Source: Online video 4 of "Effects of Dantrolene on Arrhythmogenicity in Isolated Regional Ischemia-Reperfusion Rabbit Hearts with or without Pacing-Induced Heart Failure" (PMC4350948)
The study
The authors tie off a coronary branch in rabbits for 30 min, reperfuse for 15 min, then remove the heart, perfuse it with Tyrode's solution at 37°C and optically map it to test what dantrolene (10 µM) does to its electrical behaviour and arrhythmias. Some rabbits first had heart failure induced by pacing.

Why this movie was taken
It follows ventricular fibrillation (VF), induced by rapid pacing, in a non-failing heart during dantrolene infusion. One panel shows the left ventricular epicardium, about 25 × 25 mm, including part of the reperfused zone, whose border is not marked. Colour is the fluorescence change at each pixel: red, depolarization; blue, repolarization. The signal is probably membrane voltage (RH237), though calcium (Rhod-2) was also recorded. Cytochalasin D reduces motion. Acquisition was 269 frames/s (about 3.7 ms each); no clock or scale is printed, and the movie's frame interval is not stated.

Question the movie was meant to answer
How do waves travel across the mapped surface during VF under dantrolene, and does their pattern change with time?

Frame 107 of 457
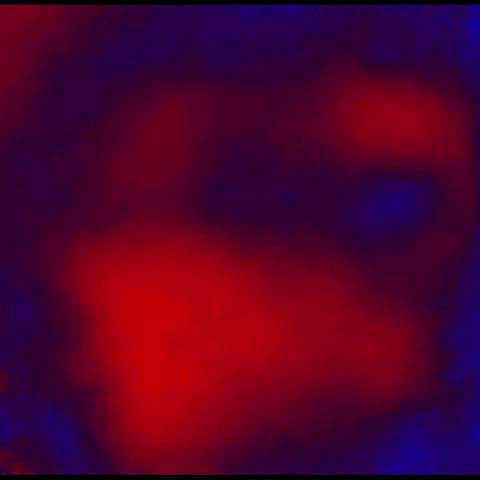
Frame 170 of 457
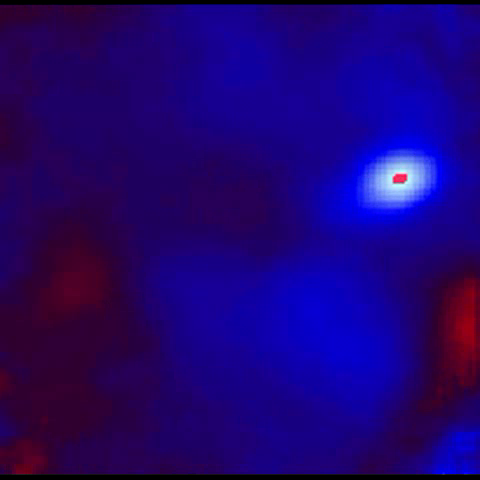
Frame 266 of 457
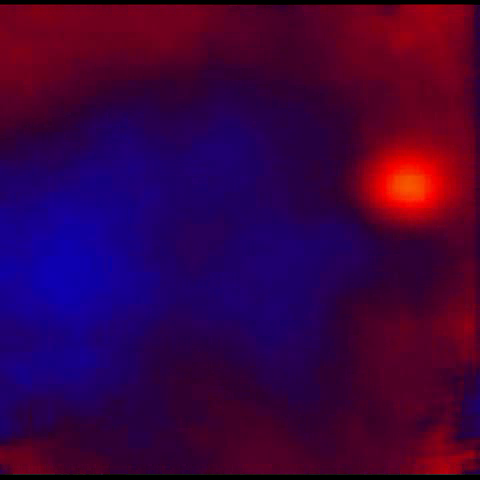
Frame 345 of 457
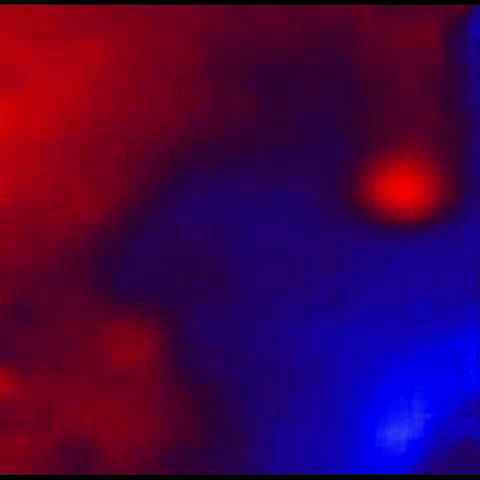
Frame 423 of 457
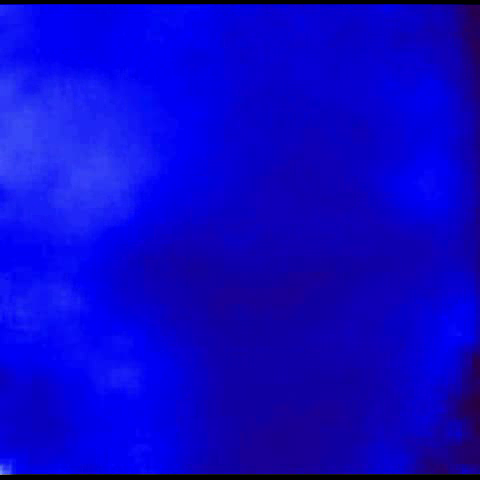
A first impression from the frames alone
A second small island repolarizes late and overlaps the patch where a later wave begins. Seen: an island about 3 mm across is still depolarized at frame 209, when nearly all muscle around it has recovered after the activation visible there at 196. The same place stands out at 339 and 345, and by 352 it is an isolated depolarized dot in repolarized muscle. At 274 a faint depolarized strip covers this place while neighbouring muscle is deeply repolarized, and a broad wave follows. The notes describe only the other spot, which often moves opposite to its surroundings; this one fires with its neighbours and recovers last. Inference: a local cluster of myocytes may have long action potentials or poor coupling. Late-recovering muscle can re-excite recovered neighbours or host an afterdepolarization, so it could be linked to the origin of the wave near frame 271. A vessel, scar or recording effect is also possible, and the overlap at 274 could be chance.

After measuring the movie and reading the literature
A reperfused heart patch sometimes recovers late
In one rabbit heart, a fixed 3 mm patch just inside the reperfused area stayed electrically 'on' clearly longer than its surroundings in 2 of 13 measured beats, but it was not where the next wave began.

Muscle that recovers late can block or re-excite its neighbours, so the first reader asked whether a small island low on the left ventricle was late and whether it launched a later wave. Occasional lateness is there; the link to the wave is not.

First, what counts against the idea. The island's APD50 lies outside its surroundings in only 2 of 13 measurable cycles, 1 of 9 in this movie and 1 of 4 in f3. Its mean excess is unremarkable (94th-95th percentile of sites for APD50, lower for APD80), and 5-9% of sites have one equally extreme cycle. In some waves it is more repolarized than its surroundings. Raw fluorescence, Rhod-2, steady pacing and histology are unavailable, so the cause is untested.

What is seen is a fixed focus about 3 mm wide, standing out at frames 200-213 and 338-358. The clearest case is the last fibrillation beat: island and ring activate together near frame 319, but APD50 is 39.5 against 33.0 frames, roughly 147 and 123 ms, at the core of a wider long-APD patch. The focus recurs within 0.6 mm in the induction movie of what appears to be the same heart, and not at that camera position in the failing heart. Local-variability maps agree within a heart but not between hearts, so it is not the camera.

The frame 271 wave did not start there. The island had fallen below the field median by 268; the wave rises first at 269, about 3 mm up and to the right, and reaches the island 2-3 frames later. The overlap at 274 is that wave arriving.

The paper already reports this wave as arising from the IR-zone border, 'focal breakthrough' in Fig. 6d at 1036 ms. The island lies inside that border. Fig. 6e plots, without comment, a small white-centred spot about 1.2 mm from the f3 focus, within a region of discordant alternans. Figures 2-4 show no such island.

My inference is a local part of this heart's beat-to-beat repolarization pattern, at about 45%. Rate dependence is not established: the APD50 excess did not follow the preceding interval, though the APD80 excess nominally did. Local motion or an optical effect (about 30%) and ordinary fibrillation variability (about 20%) remain open.

Uneven repolarization, nodal lines and breakthrough at the reperfused border are known in this model (PMC8473906). What is left is one small fixed focus in one heart, of modest interest.

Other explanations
1. Residual motion or optical effect (vessel, local brightness), a weak version of the known spot: about 30%. For: round, fixed, deviates in both directions, late-phase excess is what contraction would give, Fig. 6e draws both spots as white-centred rings. Against: correlation with the known spot is weak and of opposite sign in the two movies (0.22, -0.19), and in f3 frames 44-53 the known spot is strongly negative while the island is positive. Motion local to the island is not excluded.

2. Ordinary VF variation and electrotonic effect of blocked waves, with no special tissue: about 20%. For: 11 of 13 cycles unremarkable; 5-9% of sites have one equally extreme cycle; block at the IR border is drawn in Fig. 6d at 848 ms. Against: same place within 0.6 mm in two movies, and the 319 beat has no following wave.

3. Camera or illumination pattern: about 2%. Local-variability maps do not match between hearts (r 0.03-0.11, p 0.2-0.56) but do within a heart (r 0.78, 0.87; positive control).

4. Afterdepolarization or source of the 271 wave: about 4%. For: near, same border. Against: recovered first, activated after the origin.

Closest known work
Nearest: PMC8473906 (opened by keyword), the IR rabbit model with the same alternans analysis: large APD gradients at block, nodal lines reaching the IR border, breakthroughs at VF onset. Same kind of border-zone unevenness; differs in being regional, under pacing and hypothermia. Left as new: only one fixed 3 mm focus in one heart.
PMC4350948 (source; opened): same heart; reports the breakthrough and nodal lines, not the island.
PMC5655020 (opened by keyword): discordant alternans in rabbit hearts, APD differences about 30 ms, optical blur about 1 mm; no IR, no island in passages read.
PMC4357036 (opened by keyword): rabbit regional ischemia; amplitude alternans remaining in 'a small area near the apex'; ischemia, not reperfusion.
PMC12048301 (opened by keyword): VF triggers with drug-made local repolarization heterogeneity in pig; discusses late tissue re-exciting early-recovered tissue. That is the first reader's mechanism; the timing here does not fit it.

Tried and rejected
- Consistently longer APD: rejected, 2 of 13 cycles.
- Dependence on the preceding interval: absent for APD50, nominal for APD80; not claimed.
- Island as source of the 271 wave: rejected.
- Source of the next wave (about 318): earliest half-rise is low and right of the island, spreading toward it.
- Shared camera pattern: rejected with positive control.
- Pure gain difference: rejected for the two late windows.
- Common motion with the known spot: weakened, not excluded.
- Limits: compressed colour, short truncated VF cycles, overlapping null sites, several uncorrected tests; ring and island differ in activation direction.

